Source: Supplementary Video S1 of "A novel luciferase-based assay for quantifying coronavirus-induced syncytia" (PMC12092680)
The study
The authors develop a split-luciferase assay, read from culture medium, to measure cell-cell fusion in cultures infected with feline coronavirus (FCoV) or expressing coronavirus spike (S) proteins. Spike is the viral surface protein that binds host receptors and mediates membrane fusion.

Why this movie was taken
It follows living cells by time-lapse microscopy, to complement the assay's whole-well readings. Fcwf-4 cells (Felis catus whole fetus line) were transfected with a vector for GFP-tagged FCoV spike; no virus was added. Single panel, greyscale transmitted-light view (looks like phase contrast); GFP fluorescence is not shown, so the frames do not reveal which cells express the spike. Keyence BZ-X800 microscope, one picture every 5 min. The file has about 62 distinct images, so roughly 5 h if none were skipped; no clock is printed and the starting time after transfection is not stated. Scale bar 100 µm.

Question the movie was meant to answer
What, if anything, happens to spike-expressing cells over time, where in the field, and how fast?

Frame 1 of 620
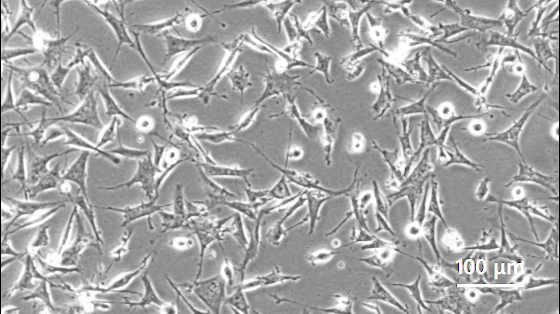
These Fcwf-4 cells, a feline line widely used to grow FCoV, are a loose network of adherent cells in which some, after transfection, should be making GFP-tagged spike. Spike is a class I fusion protein: it matures through the secretory pathway, and the fraction reaching the plasma membrane can bind a receptor on a neighbour (aminopeptidase N for type II FCoV; the type I receptor is unsettled). In other coronavirus work, spike then inserts its fusion peptide into the neighbour's membrane and refolds, pulling the two bilayers together. If a pore opens and widens, the cells share cytoplasm and become a syncytium. With no virus here, any fusion would have to spread through cell contacts, so the movie tests whether spike suffices, and how fast.

At the start the cells are mostly separate spindles and stars, well spread and subconfluent, with long thin processes that touch neighbours and leave bare substrate between them. Those contacts are where spike could meet receptor. Scattered round, phase-bright cells are probably mitotic, poorly attached or dying. I see no clear syncytium, although in the crowded clusters borders are hard to resolve, so small early fusions can't be excluded. Phase contrast doesn't show which cells express spike.

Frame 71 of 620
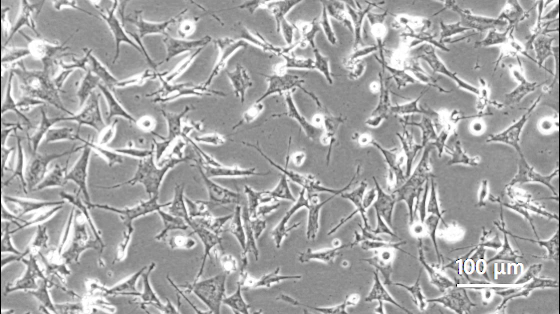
Over roughly 35 minutes the cells mainly remodel their adhesions one by one, and I cannot identify a definite fusion. Most spindles keep their outlines and contacts, so if spike is at the surface it has not yet caused widespread merging.

The clearest change is in the right-hand network. A long, thin cell progressively shortens into a compact, phase-bright body, as expected when actomyosin tension outpaces adhesion. Nearby, a round cell stays smooth for about 20 minutes, then blebs, elongates into two lobes with two dark centres about 10 minutes later, and ends as an irregular bright clump, while the spindle beside it keeps its process. Mitotic exit fits the two-lobed stage; blebbing death could also look like this, and nothing shows the two cells merging.

Another round cell close by barely changes. That is not long for mitosis, which from entry to anaphase averages about 30 minutes in A549 cells and about an hour in HeLa (PMC3180452), so it may be dividing or just poorly attached.

Left of centre, a granular stellate cell broadens, and the bright border between it and the cell curving along its right side fades over about 20 minutes. This is a possible early fusion, but overlap could explain it.

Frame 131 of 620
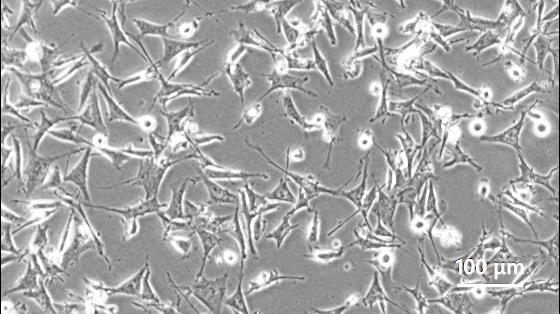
Over these 30 minutes individual cells still dominate: several lose adhesion and round up, but I see no definite syncytium forming. Rounding can be quick. In the central-left network a plump spindle becomes a smooth sphere within about one 5-min step and stays round for the remaining 25 minutes, which fits mitotic entry or actomyosin contraction after detachment. Nearby, a star-shaped cell pulls in one arm over 10 to 15 minutes, then stalls.

The most informative cell first looks like a bright sphere on a thin, spread base. The base disappears within about 10 minutes, leaving one sphere, which then flattens into an angular body. No daughter pair appears, so reversible rounding fits better than completed division; a sphere fusing with a cell beneath it is possible but unproven.

Toward the top centre, a spindle retracts its far end and bends onto a stellate neighbour. Their border is unclear, so contact or fusion remains open.

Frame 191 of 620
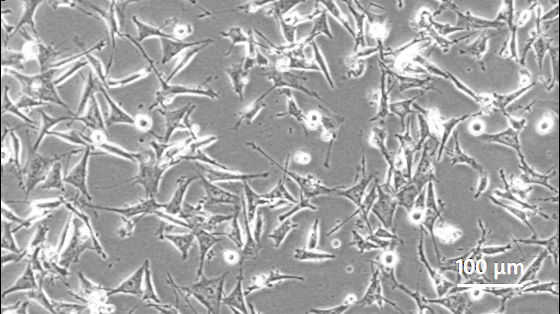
The granular patch left of centre now appears to take in a neighbour, the first event here that looks like spike-driven fusion. A spindle lying along the patch's upper edge keeps its bright outline for about 10 minutes, shortens into a compact body by 20, turns ragged, and by the end has no border of its own. A round, rimmed outline about the size of a nucleus remains in the top of the patch where it lay. Pore opening followed by pooling of cytoplasm would do this, and a delivered nucleus would look like that ring; retraction over the patch, or death leaving a vacuole, could look similar without a cytoplasmic marker.

In the right-hand network the cells mostly gain contacts. One sphere keeps its shape for about 5 minutes, then turns ragged and flattens within the next 5 to 10, and ends irregularly against a neighbour's process, so it is probably reattaching. The round partner at the long spindle's tip stays compact for about 20 minutes, then loses its smooth outline as the spindle to its right moves in; fusion, overlap or contraction could explain that.

A nearby spindle group contracts into a bright clump and partly re-extends, which argues against treating every clump as fusion. Another sphere stays round throughout.

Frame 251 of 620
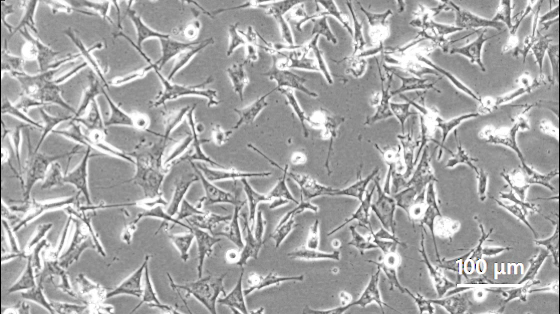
The probable syncytium left of centre goes on growing. The small angular cell at its upper right edge becomes ragged and thins within about 10 to 20 minutes, has no separate outline by about 25, and granular cytoplasm now extends up to where it stood. The patch's left side is meanwhile a smooth, curved margin. Spike-driven fusion followed by shared spreading fits; death of the angular cell, with the patch moving into its space, is the main alternative, and dark specks left nearby keep that open.

In the right-hand network, several rounded cells abruptly leave their spherical state without clear fusion. Two spheres stay smooth for about 5 minutes, then both become lobed within the next 5. The one beside the stellate cell elongates, looks roughly two-lobed at about 15 minutes, and ends as an irregular bright mass along that neighbour's arm. Mitotic exit before respreading, or death, could explain this; the neighbour keeps its shape, so nothing shows shared cytoplasm.

The fusion candidate at the long spindle's tip now looks weaker: within about 10 minutes the blurred clump resolves into a round body and a granular one, and the right-hand spindle draws back before touching again. Beside the patch, a bright cluster loosens into separate spindles, so many contacts stay reversible.

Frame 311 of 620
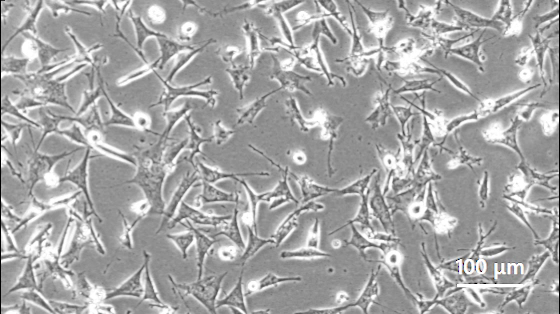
The probable syncytium left of centre broadens over these 30 minutes into a larger sheet with a smooth, curved right edge and few visible internal borders, and its granular cytoplasm reaches farther down. Spike-driven pore widening could give this shape as neighbours pool cytoplasm and spread together. A bright spindle against its upper right side loses its halo over the last 20 to 25 minutes and flattens into a granular strip; it may be joining, or only spreading. Overlap remains possible, and I can't count nuclei. The bright cell at the sheet's lower edge draws in its long left process about 20 minutes into the interval and becomes compact, but stays distinct.

In the right-hand network, the long spindle's round partner becomes less smooth over the last 10 minutes and looks more continuous with the spindle on its right. This revives that fusion candidate, although that contact has reversed before. The sphere at that spindle's far end separates within about 15 minutes while the spindle keeps its shape, so they had not merged. Lower down, a small spindle parts from a stellate neighbour: cell contacts here still often break.

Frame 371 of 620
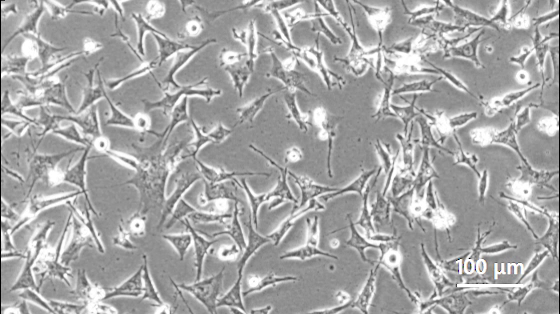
The patch left of centre is still the best syncytium candidate, because it stays broad and becomes thinner over these 30 minutes. Its once sharp lower margin fades, and granular cytoplasm runs on with few visible borders. Pooled cytoplasm spreading after spike-driven fusion could do this, but so could flattened, overlapping cells, and nuclei still can't be counted. The bright neighbour rounds up and shifts away from it, so that cell has not joined.

In the right-hand network, the spindle to the left of the round partner thins its link within about 10 minutes, then detaches and shortens, so those two had not fused. The round partner keeps its hold on the right-hand spindle, but a distinct bright, rounded body is visible again at its end, weakening the fusion reading I revived last time.

Lower down, a ragged cell loses its bright lobe, extends a process and contacts the small spindle by about 15 minutes. Both keep separate shapes for the next 15, so contact has not led to visible merging.

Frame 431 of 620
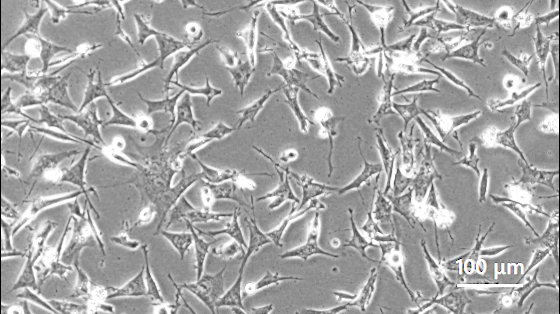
The patch left of centre strengthens as a syncytium candidate. Its thin, granular sheet persists, and several rounded outlines become easier to see in its middle over the last 20 minutes. These could be clustered nuclei, as in coronavirus syncytia, but vacuoles or overlapping cells would look similar, so I still can't count nuclei. What looks like a bare, lens-shaped gap between the sheet and the cells on its right narrows steadily, bringing membranes close enough for spike to act, although spreading alone could do this.

Its neighbours do not clearly join it. The sphere at the left end of the adjoining spindle turns irregular after about 15 minutes and shifts onto the spindle, but remains distinct. Below, a ragged round cell moves to the sheet's lower edge without visibly merging.

To the right, a process-bearing cell becomes a bright clump within about one 5-min step, so abrupt contraction or death remains faster than any growth of the sheet.

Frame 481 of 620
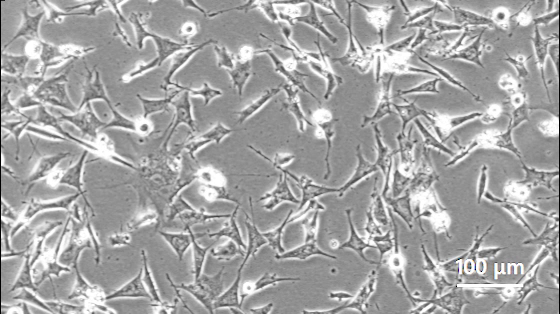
The probable syncytium left of centre now closes onto the elongated cell to its right, another step that looks like fusion. The lens-shaped gap between them shrinks over about 20 minutes to a bright dot and is gone by the end, and I can't see a clear border where it was. Spike engaging receptor across such close membranes could open and widen pores here, but simple spreading or overlap would also close the gap. At least two oval, rimmed outlines persist in the sheet, as nuclei might, though I can't be sure of a count. The ragged cell at the lower edge flattens and elongates late on, so it may be joining or just reattaching.

The adjoining process-bearing cell on the right instead collapses into a bright, rounded body in the last 5-min step, beside another that stays distinct. Loss of adhesion, early death or tension from the sheet could explain this.

Elsewhere, a spindle at upper centre rounds up within about 10 minutes, so the sheet is still a local exception.

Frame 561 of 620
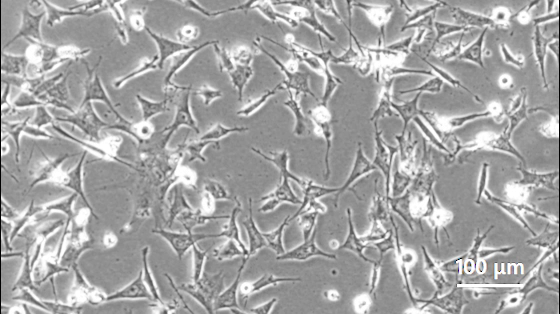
The probable syncytium left of centre now gives its clearest sign of recruiting a neighbour. The ragged cell at its lower edge loses its bright outline within about 15 to 20 minutes, flattens, and becomes a granular patch with no visible border from the sheet, whose edge now curves smoothly down to it. Spike-mediated pore widening, with cytoplasm and cortex then pooling, would explain this. Spreading beneath or against the sheet could look similar without a cytoplasmic marker. The patch persists for the remaining 20 minutes, so it is more than a brief touch.

The elongated cell on the sheet's right also seems to have stayed joined. No border reappears where the gap closed, and that cell's far side has become the sheet's smooth, curved right margin; the pale, lens-shaped strip lower down lies beyond it, between the sheet and the next cell. The two bright bodies farther right separate near the end; the upper one moves against the sheet but stays distinct.

Below the sheet, another ragged cell rounds up late without joining, so rounding still proceeds independently of apparent fusion.

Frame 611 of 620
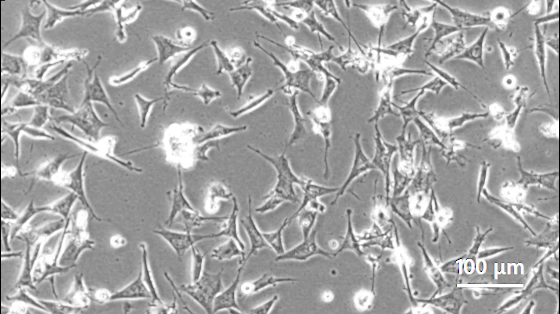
The probable syncytium left of centre now collapses, and the way it does so is the strongest evidence yet that it was one connected unit. The sheet stays thin for about 10 minutes, narrows into a granular body over the next 5 to 10, then in the last 5-min step becomes a single ragged, phase-bright mass roughly 60 to 70 µm across, leaving bare substrate and thin tethers. The flattened patch at its lower edge is drawn in with it, supporting the recruitment I suggested. So is a stellate cell above it, which had stretched a long arm down the sheet's right side with no clear border beforehand. A shared actomyosin cortex outpulling weakened adhesions, perhaps as the syncytium dies, would explain this; tightly adherent separate cells could also contract together.

The round cell above and the nearer bright body on the right can no longer be told from the mass, but may only be swept in. The second bright body, farther down, stays separate, and so do the two spread cells at upper right that end touching the mass, the triangular cell above and the stellate cell below, which keeps a thin tether to it. In the right-hand network, another bright group contracts within about 5 minutes.

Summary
Transfected Fcwf-4 cells should carry spike on their surface, where it can bind receptor on a touching neighbour, refold and join their membranes. Over about 5 h, most cells kept separate outlines while extending, retracting, rounding and reattaching. Many contacts broke again, and cells often rounded or contracted within 5 to 10 min.

One region left of centre behaved differently. By about 1.6 h (frame 191), a spindle lying on a granular cell had lost its outline, leaving a nucleus-like ring; by about 2.1 h (frame 251) a small angular cell beside it had also lost its own. By about 2.6 h (frame 311) the patch was a broad, smooth-edged sheet with few internal borders. By 4 h (frame 481) the gap to an elongated cell on its right had closed and at least two nucleus-like ovals were visible. By about 4.7 h (frame 561), a ragged cell below had lost its visible border with it. At about 5 h (frame 611), the sheet, after narrowing for 5 to 10 min, contracted in one 5-min step into a bright mass 60 to 70 µm wide. A stellate cell above it was drawn in, while two spread cells at upper right and a bright body below stayed separate.

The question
The movie answers this partly. One cell group left of centre probably formed a syncytium, and the authors' legend also places a syncytial cell in the middle-left. It seemed to gain neighbours one at a time from about 1.5 h on, individual cells losing their outlines over roughly 15 to 30 min, then collapsed together within about 15 min. Frames 191, 251, 311, 481, 561 and 611 show this best, and the collective collapse is the strongest evidence of connection. Most other cells stayed individual, including the right-hand network, whose fusion candidates separated or stayed ambiguous.

The movie doesn't prove fusion, since shared cytoplasm can't be seen, nuclei can't be counted reliably and overlapping cells could contract together. Nor does it show that spike caused it, because GFP is absent and there is no untransfected control.

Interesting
First, the sheet's collapse left bare substrate and thin tethers, so contractile force probably overcame adhesion; whether it was dying is unknown. Syncytia made by SARS-CoV-2 spike grew steadily and then died by rupture (PMC8384103), but this mass shows no clear rupture by the end. I am confident of the contraction but not its cause. Myosin or ROCK inhibition, with a viability dye, could separate tension from death.

Second, the suspected fusion stayed local although contacts were common. High spike expression or receptor availability in that group might set a threshold, but this is a guess and chance is possible. Mixing spike-expressing and receptor-bearing cells with different cytoplasmic labels, while measuring surface spike, would test it and show true content mixing.

Third, a sphere just above the sheet stays round from frame 1 through frame 601, about 5 h, and can no longer be told from the collapsed mass one step later. That is long for ordinary mitosis, so mitotic arrest, transfection stress or poor attachment could explain it. It hardly moves between images until the collapse, so I am fairly sure it is one cell. A chromatin label, death dye and mock-transfected control would distinguish these.

